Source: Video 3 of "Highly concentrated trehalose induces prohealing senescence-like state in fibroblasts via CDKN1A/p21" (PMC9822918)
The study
The authors add trehalose, a nonreducing disaccharide of glucose, to primary human dermal fibroblasts, grown as flat monolayers or in collagen gels used to build living skin equivalents, and ask how the sugar affects the cells and the skin cultures and grafts made with them.

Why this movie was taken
It belongs to a set of four time-lapse films of fibroblast monolayers, one per condition: vehicle, trehalose 30 mg/ml, trehalose 100 mg/ml and sucrose 100 mg/ml. This one is the 100 mg/ml trehalose condition (about 292 mM). The cells are normal human fibroblasts isolated from skin. Imaging is phase contrast in a single panel, with no fluorescent marker or stain; grey levels reflect optical differences, not a specific molecule. The clock printed at lower right runs from 0 h to about 51 h 40 min, roughly 20 min between frames, 156 rounds in all. Scale bar 10 µm (lower left). The exact delay between adding trehalose and the first frame is not stated.

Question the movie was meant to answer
What do the shape and number of the fibroblasts do over about two days in this concentration of trehalose?

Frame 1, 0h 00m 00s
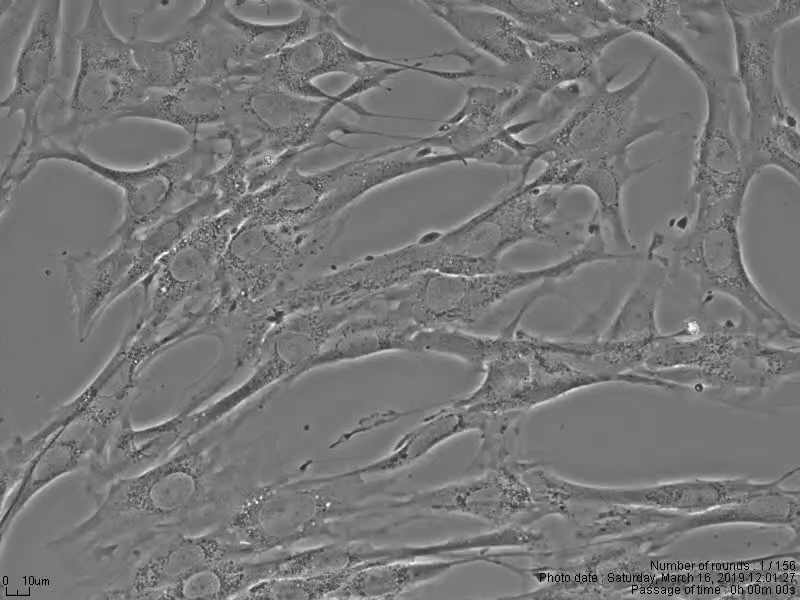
These are human dermal fibroblasts, the connective-tissue cells that make and remodel skin collagen. On a flat dish they spread through focal adhesions, pull on the substrate with actin stress fibres, crawl by extending a front and retracting a tail, and divide until crowding slows them. The experiment adds about 292 mM trehalose, which would roughly double the medium's osmolarity. The sugar crosses mammalian plasma membranes poorly, so water should leave the cells first, while some sugar probably enters slowly by endocytosis and could load lysosomes. The matching sucrose film helps separate osmotic effects from trehalose-specific ones.

At this point the fibroblasts are attached, spread and not yet confluent. Most are elongated and run in loose parallel streams, touching neighbours around open, cell-free spaces. Their oval nuclei lie in flat cytoplasm, ringed by granules that are probably a mix of mitochondria, lysosomes and other vesicles. Several cells end in thin, drawn-out processes, and one has a ragged, beaded tip reaching into a gap. These may be ordinary trailing tails or early shrinkage under the osmotic load; one frame, with an unknown delay after sugar addition, cannot decide. I see no clear rounded mitotic cell and no widespread detachment, so this is a largely intact starting population.

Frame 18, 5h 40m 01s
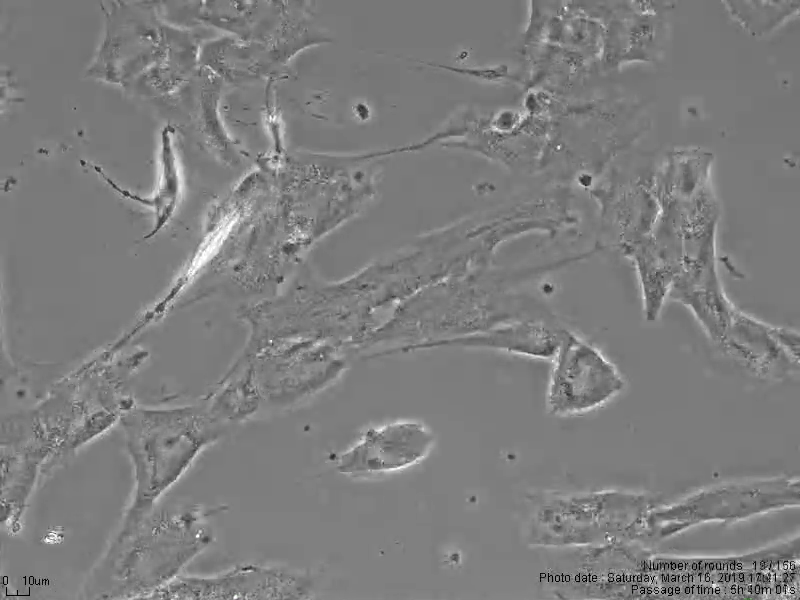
The fibroblasts are pulling out of their connected streams, so the sheet is breaking into islands and single cells. At about 1 h the network is still intact, though a few cells toward the left already narrow and gain bright edges. Seams open by 2 to 3 h, then bridges thin and part. One lower cell is stretched on a long tail at 3 h 40 min to 4 h 40 min, then gathers into a compact oval by 5 h 40 min. Another, near the left edge, is a narrow crescent with a beaded strand, and a neighbour has become a bright, probably thickened spindle.

Osmotic water loss takes minutes, so hours of retraction more likely reflect actomyosin contraction outlasting weakened adhesions, perhaps triggered by hyperosmotic stress. Fibroblasts in the sucrose film at the same concentration draw in to thin, bright-edged cells by about 3 h, while vehicle cells keep their streams, so the early retraction need not be trehalose-specific. Nuclear outlines fade here, but they fade over the same hours in the vehicle film, so this is mainly focus. Many cells remain spread, and I see no clear division. Emptier ground is not proof of death: retraction and migration also clear it, though a few dark round bodies could be dying cells or debris.

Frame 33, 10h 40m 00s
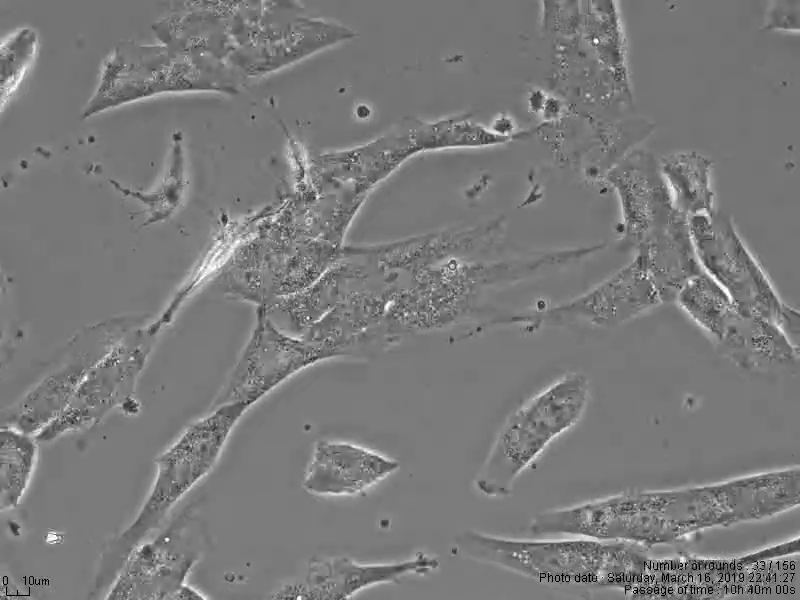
The fibroblasts are still alive and motile, and they are rearranging rather than simply continuing to shrink. The cell that had been wedge-shaped beside a tailed neighbour breaks contact by about 7 h 20 min, becomes compact, then elongates into a spindle by 9 to 10 h. Its narrow end is its front: the tip advances about 20 µm between 9 h and 10 h 40 min and becomes a thin, granule-free lamella, so the cell has rebuilt front-rear polarity and is reaching toward the cells below. Its former neighbour extends the other way, touches the cluster at right by 8 h 40 min and joins it by about 10 h. Another cell thickens the bridge to the central group. The breakup into islands noted earlier is therefore partly reversible, perhaps because the cells have regained volume by taking up ions and osmolytes, as in other hyperosmotically stressed cells.

The crescent cell differs: it loses its bright edge by 6 h 40 min, then stays fixed, so it is probably a dying cell or an adherent remnant. Granules look more conspicuous in many cells; lysosomal loading is possible, but focus could contribute. I see no clear division or wave of detachment.

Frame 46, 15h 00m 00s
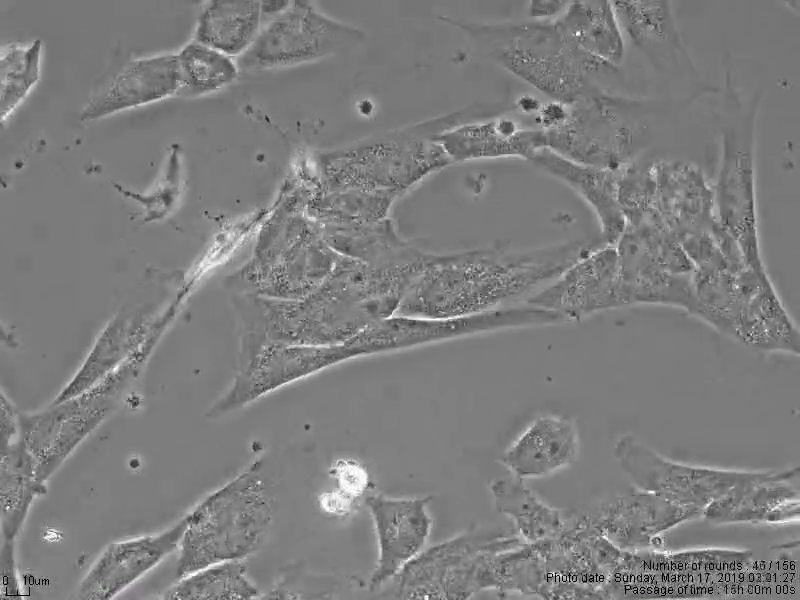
Two fates now diverge: most fibroblasts spread and reconnect, while one isolated cell appears to die. The lower cell that had gathered into an oval, by now a small wedge, contracts abruptly by 12 h, bulges on one side until 13h 20m, then collapses into bright, unequal lobes at 13h 40m that persist to 15 h. Mitotic rounding could begin similarly, but a dividing fibroblast would usually yield two daughters that flatten again. The uneven lobes and lack of respreading favour apoptosis-like death, with contractile blebbing as the cell lets go of the dish.

The isolated spindle gives the opposite picture. Its lamella touches the cells below at 12h 40m, and at 13 h two compact cells lie where one had been, each with what looks like a nucleus by 13h 40m. No rounding was caught at 20 min sampling, so two overlapping cells, or a cell with two nuclei, pulling apart is likelier than mitosis, but a division is not excluded.

Elsewhere, the lower bridge parts between 12 h and 12h 40m, yet the central cells extend toward the right-hand cluster and close a cellular ring around the gap. The right-hand cells, at first compact with bright seams, flatten into a continuous sheet by 15 h. This supports recovered adhesion and protrusion in most cells, so the death is probably individual vulnerability; its cause, trehalose included, cannot be assigned here.

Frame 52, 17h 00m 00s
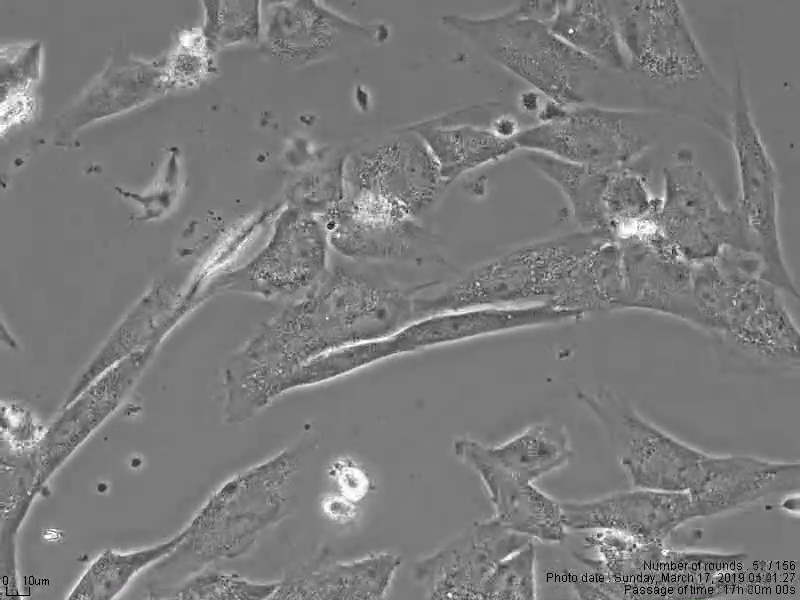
A burst of cell collapse now runs through the culture while neighbouring fibroblasts stay spread and crawling. A cell in the central cluster contracts into a rough, bright-rimmed body by 16h 20m and an irregular granular mass by 16h 40m. By then about five more, in separate groups, have also thickened and roughened, including the small compact cell between its upper-left neighbours. Their ragged surfaces favour apoptosis-like blebbing driven by actomyosin contraction. Mitotic cells usually round smoothly, but 20 min sampling leaves division possible until daughters respread or fail to.

The near-synchrony weakens my earlier reading of isolated vulnerability. A shared stress crossing individual thresholds, or a brief disturbance of this culture, could explain it. The vehicle and sucrose films, which carry the same clock, show no matching burst at that hour, so a disturbance common to all the dishes is unlikely.

The earlier lobed cell still has not respread, supporting death. Survivors remain active: the lower of the two small cells that parted at 13 h crawls away from it to join those below, the upper one reconnects with a neighbour at lower right, and cells around the central gap spread inward and narrow it.

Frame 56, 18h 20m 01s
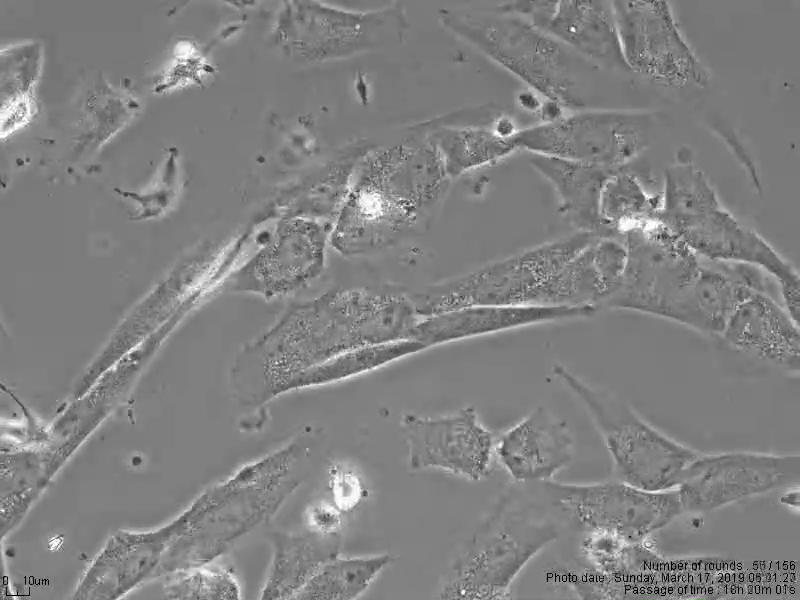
The surviving fibroblasts keep crawling while the collapsed ones stay condensed, so the burst has not become a general detachment. The large cell below the central group extends a thin, granule-free lamella at its free end, clearest from 18 h, after a brief ruffle there at 17h 20m. This probably reflects actin polymerization pushing a flat front ahead of the organelles. The long spindle beside the right-hand cluster draws its body down along the cluster's edge, leaving a thin tail strand on the dish, as when contraction outpaces adhesion release at the rear.

At lower right, the connected pair pulls away from the cells below and resolves into two spread cells sharing a narrow contact. I saw no preceding rounding, so separating neighbours are more likely than a division.

The central collapsed mass shrinks to a small bright body over spread cytoplasm, and the earlier lobed pair still does not respread. No collapsed cell yields two flattening daughters, which strengthens the case for death.

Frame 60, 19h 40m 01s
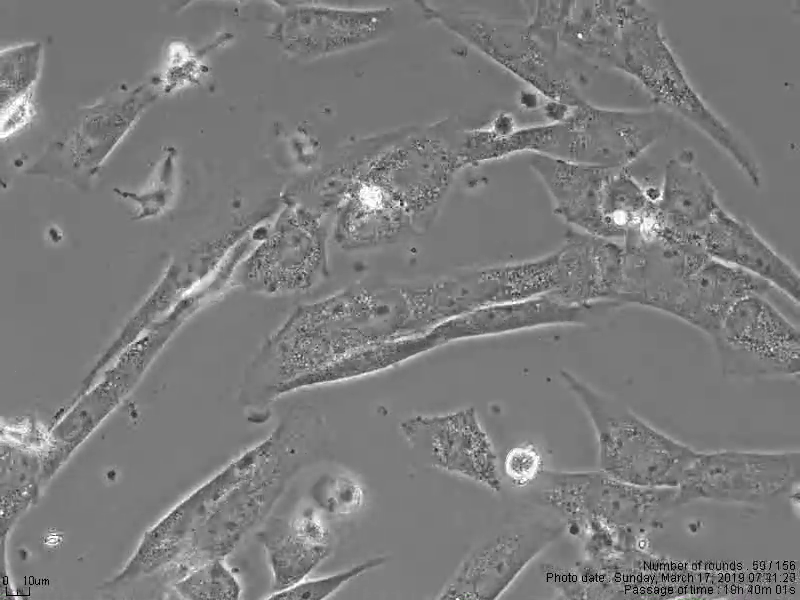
Another fibroblast has let go of the dish, while an older collapsed cell seems to lose its membrane barrier. The right-hand cell of the recently separated pair goes from flat to a bright sphere within 20 min, by 18h 40m. Its adhesions must have released quickly while cortical actomyosin pulled it round. It stays single and turns granular by 19h 40m. That smooth outline would also suit mitosis, so death is only one possibility until it divides, respreads or breaks up. Its former partner stays spread and draws out a point toward it.

In the older lobed pair, the bright upper lobe dims from about 19h 20m into pale, bubble-like compartments. Water entry and leakage through a failing membrane (secondary necrosis) would fit, strengthening the case for death.

Survivors still reshape: the upper-left cell elongates, and an upper-right cell tapers down to the thin strand, either following it or already connected to it. That makes my attribution of the strand to the departing spindle uncertain.

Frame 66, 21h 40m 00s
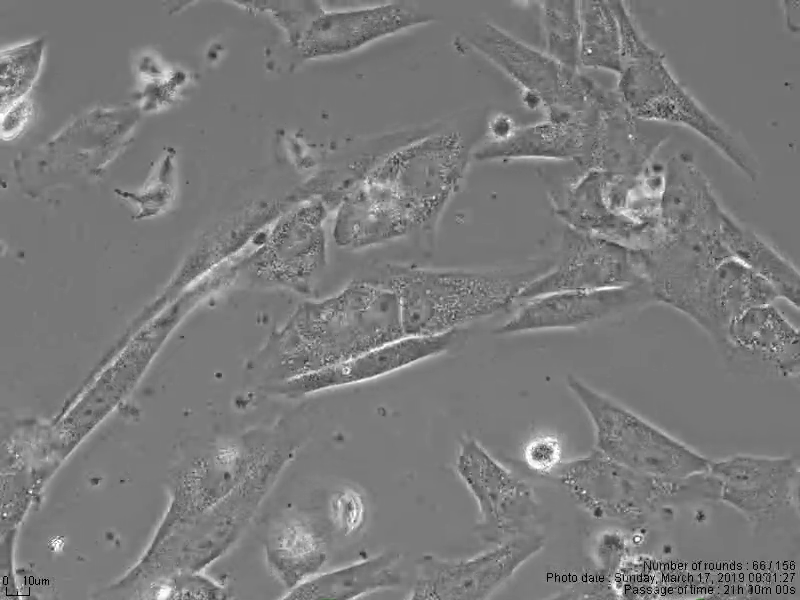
The culture is clearing or losing its collapsed cells while the survivors trade contacts. The bright mass over the central cell fades from about 20h 40m into a pale granular patch, and the bodies in the right-hand cluster turn into bubble-like compartments ringed by folded margins. Membrane failure and leakage would explain this. Neighbours might also be engulfing remnants, as fibroblasts can elsewhere, but no uptake is resolved here.

The sphere stays single and granular, with small bumps on its rim. After about three hours of rounding, normal mitosis is unlikely; death or mitotic arrest fits better. Its former partner retracts its upper corners, narrows and moves down to meet the cell below, so it was not committed to the point I described.

Below the central group, what looked like one long band narrows at a crease and parts by about 21h 20m into two spindles. With no rounding, overlapping cells sliding apart is likelier than division. The tapered lower-left cell loses its bright edge and spreads, suggesting renewed adhesion.

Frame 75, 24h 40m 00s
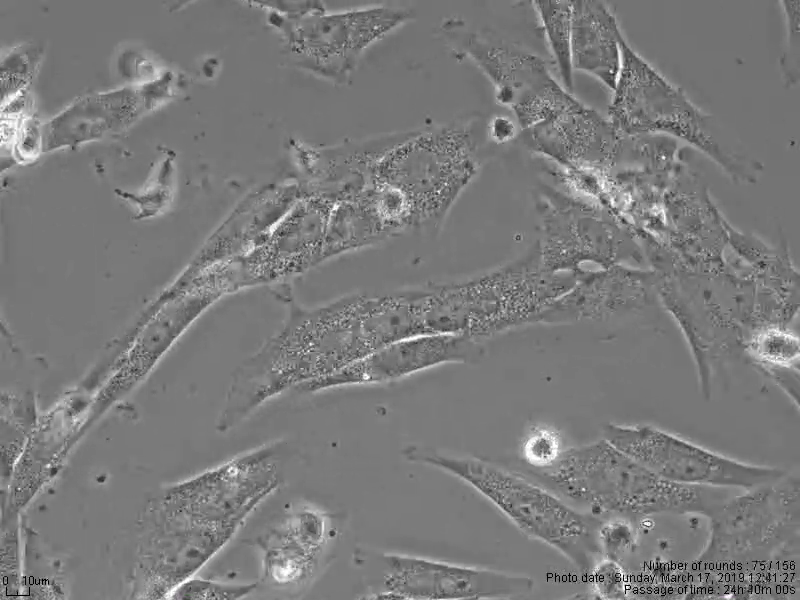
Fibroblast collapse continues, now cell by cell, while survivors close contacts around the remains. At the edge of the right-hand cluster, a flat granular cell contracts into a ragged, bright-rimmed mass by 22h. It then tightens with short strands at its border, probably retraction fibres, and neither divides nor respreads. Its speed and rough rim fit contractile, apoptosis-like collapse. Deeper in the cluster, the folded margin bunches at 22h and is drawn into a taut, granular band by 22h 40m. This weakens my membrane-failure reading: part of that mass probably still contracted, unless neighbours pulled on it. The pale patch over the central cell has not been cleared either; from about 23h it tightens into a bright ring with a dark centre.

The sphere is still single after six hours, further evidence against normal mitosis.

Among survivors, the seam between the two granular cells of the lower band brightens, then disappears by 24h 40m as they flatten together and extend the free end. The right-hand sheet sends a point downward from about 23h 20m, and the upper-left cell thickens and crawls to the bright remains at the left edge. Clearance by engulfment is possible but unresolved.

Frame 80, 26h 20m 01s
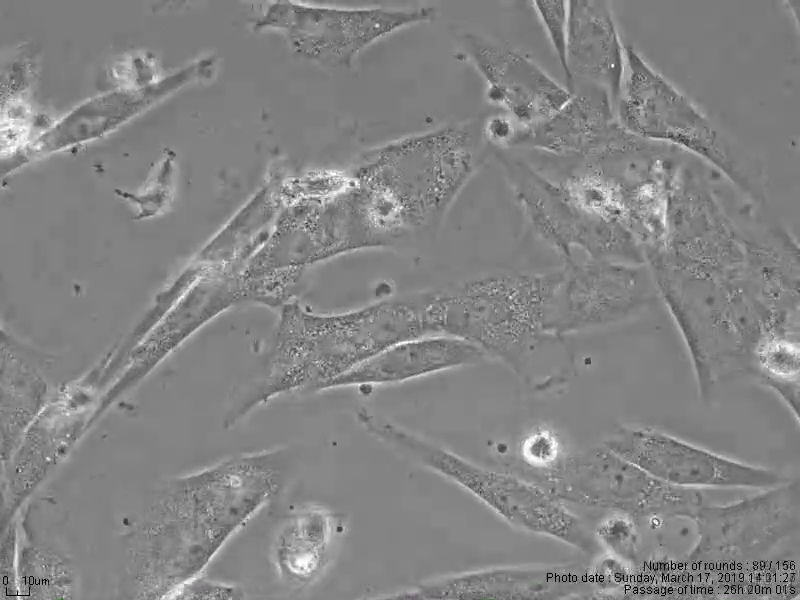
Fibroblast collapse continues one cell at a time while the survivors keep extending. A flat cell at the upper edge of the central group contracts within 20 min into a rough, bright, granular mass at 25h 20m that overlaps the ragged remnant beside it. By 25h 40m the mass is drawn into a coarse band along the group's edge, where it stays to 26h 20m. Remaining adhesions or pulling neighbours could stretch it this way. The rough surface and absence of two respreading daughters favour contractile death over mitosis, though one hour is short for ruling out division. The sphere is still single after nearly eight hours.

Nearby cells remain active. The lower band's upper corner meets the central group across the gap, and by 26h its right half pushes out a thin, ruffle-edged lamella, probably by actin polymerization. The lower spindle lengthens its upper tip into open ground, and the upper-left cell narrows into a spindle. Adhesion and protrusion therefore persist beside dying cells, arguing against uniform toxicity so far.

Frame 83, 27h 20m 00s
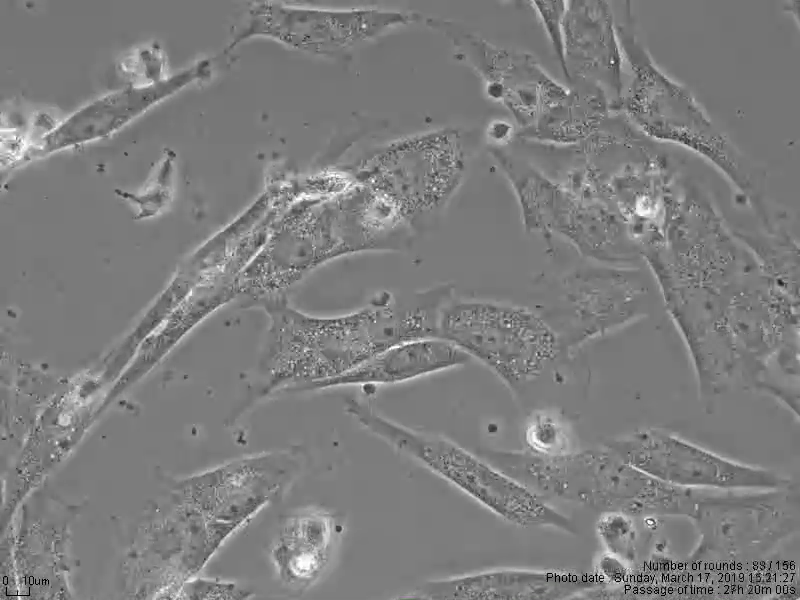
The surviving fibroblasts are rebuilding a network while older condensed remains lose their contrast. The uppermost cell draws out thin processes at both ends and by 27h appears to bridge the upper-left spindle and the upper-right group, evidence of continuing actin-driven protrusion and adhesion. The lower spindle narrows and shifts along its axis, its upper tip advancing as its rear retracts.

In the right-hand cluster, one bright mass dims by 27h to a faint patch over granular cytoplasm, while its neighbour tightens into a small bright body. A bright mass at the cluster's outer edge fades in the same 20 min step. Lysis, spreading out, or a lift out of focus could explain this dimming; none is resolved, and it is not proof that the remains have gone. The sphere's bright rim becomes uneven by 27h20m. Still single after more than eight hours, it is probably deteriorating.

The lower band's right granular cell regains a rounded border and its ruffled lamella fades, so the earlier merging seam was reversible contact or overlap, not a lasting union.

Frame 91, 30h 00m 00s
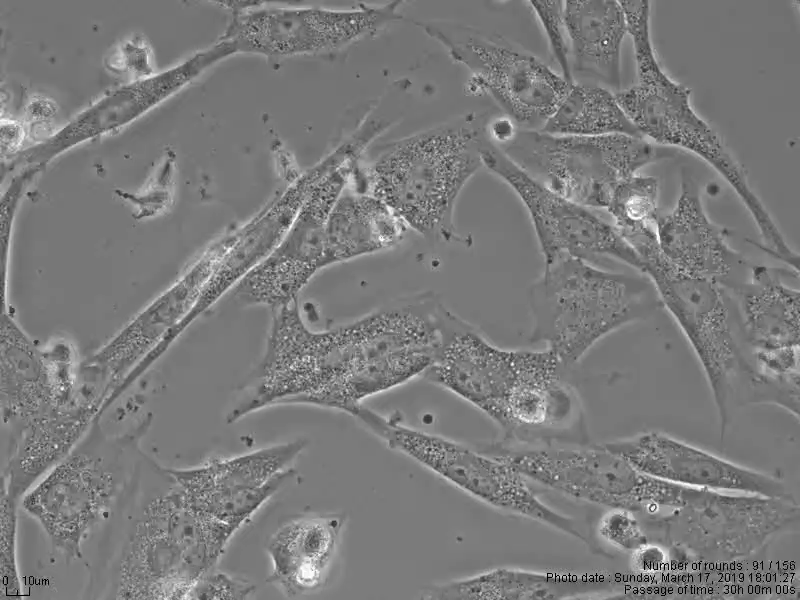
The surviving fibroblasts are strengthening their network and closing around cell remains. In the lower band, the bright border between the spindle and its granular neighbour disappears by 28h20m; two nuclei then lie side by side in apparently continuous cytoplasm, so the cells have flattened together or overlap, with fusion unproven. The lower spindle's tip touches them, and a thin, taut strand joins the left-edge cells to the upper-left spindle by 29h40m.

The sphere shifts abruptly by 27h40m beside a dark round body, perhaps a bleb or fragment, then dims as the band's right granular cell spreads around it. Engulfment is plausible, but overlap would look the same. It never divides, supporting death.

The bright band on the central group fades between 29h and 29h40m, while a spindle there extends long processes. My reading of that band as a dying cell is therefore less certain: part may have respread.

The right-hand sheet resolves into narrower cells as gaps open. Granules stand out more, but nuclei are also crisper, so focus may contribute.

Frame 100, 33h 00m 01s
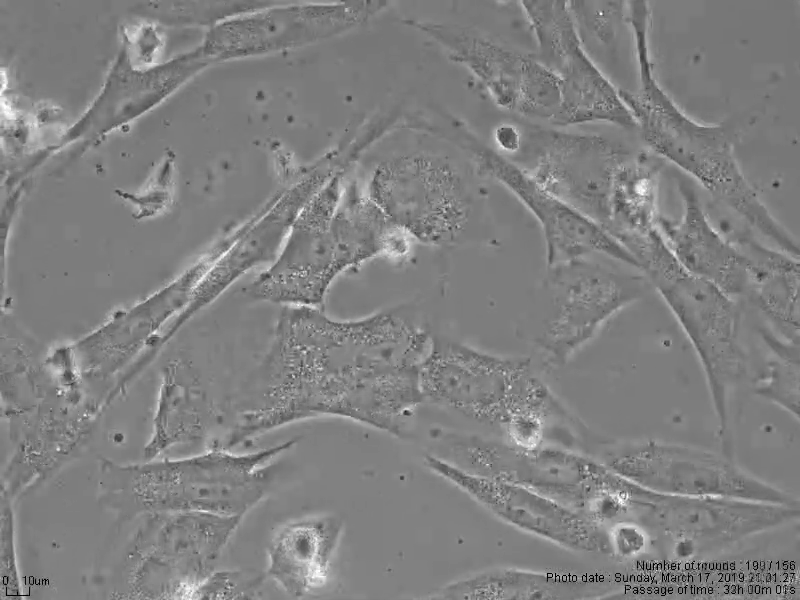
The surviving fibroblasts are migrating and reconnecting across the open ground. From about 31h20m a lower-left cell narrows, crawls up and inward, and by 33h spreads between the long spindles and the lower band. Its sharp concave rear edge suggests contraction against remaining adhesions. Over the same interval the central group's lower corner reaches the lower band, closing one side of the gap. Along the top, a thin process from the right-hand cluster arches toward the central spindle's tips and appears to meet them by 33h.

Contacts also break: the lower spindle's tip slips along the band, then retracts clear of it between 32h40m and 33h, as if its last adhesions gave way under tension.

Residue persists rather than new death: the ringed remnant over the central group, ragged at 30h, tightens into a small bright body at the group's edge by 30h40m, and it appears to trace back to the collapse at 16h20m. The old sphere remains bright-rimmed while its dark companion fades by 32h, so my engulfment suggestion gains no support. I see no clear division. Granules look fainter at 33h, but softer focus prevents reading this as lysosomal change.

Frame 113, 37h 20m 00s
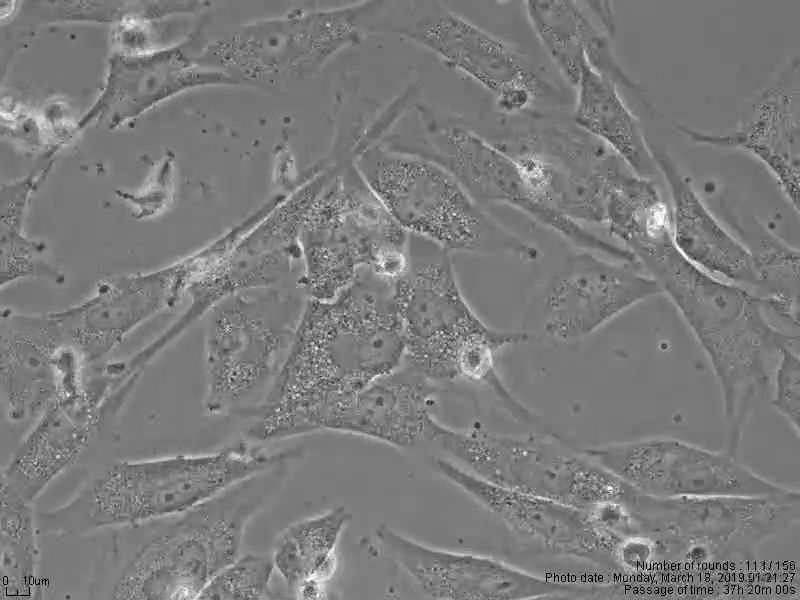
The central fibroblasts are crawling together and closing the gap they surrounded. The right granular cell of the lower band turns and moves upward from about 34h20m; by 37h20m it meets the central group. Its curved, taut free edges and the long tail left toward the lower spindles suggest actomyosin tension between remaining adhesions. The old sphere, now a bright round remnant, travels with it, about 35 µm in three hours after more than eight hours nearly in place on its own, so it is attached to the cell or partly engulfed; this film cannot tell which.

The lower-left cell loses its sharp concave edge and flattens into the space beside the spindles. At upper right, another cell draws away, leaving a pointed process, so contacts still turn over. A border reappears between the band's two nuclei, making overlap likelier than fusion.

Granules become conspicuous around nuclei in the central cells, yet less so in nearby flat cells, so focus alone is an unlikely cause. Lysosomal or autophagic loading is possible but unproven. I see no clear division; broad, non-dividing cells would fit growth arrest, which remains a guess.

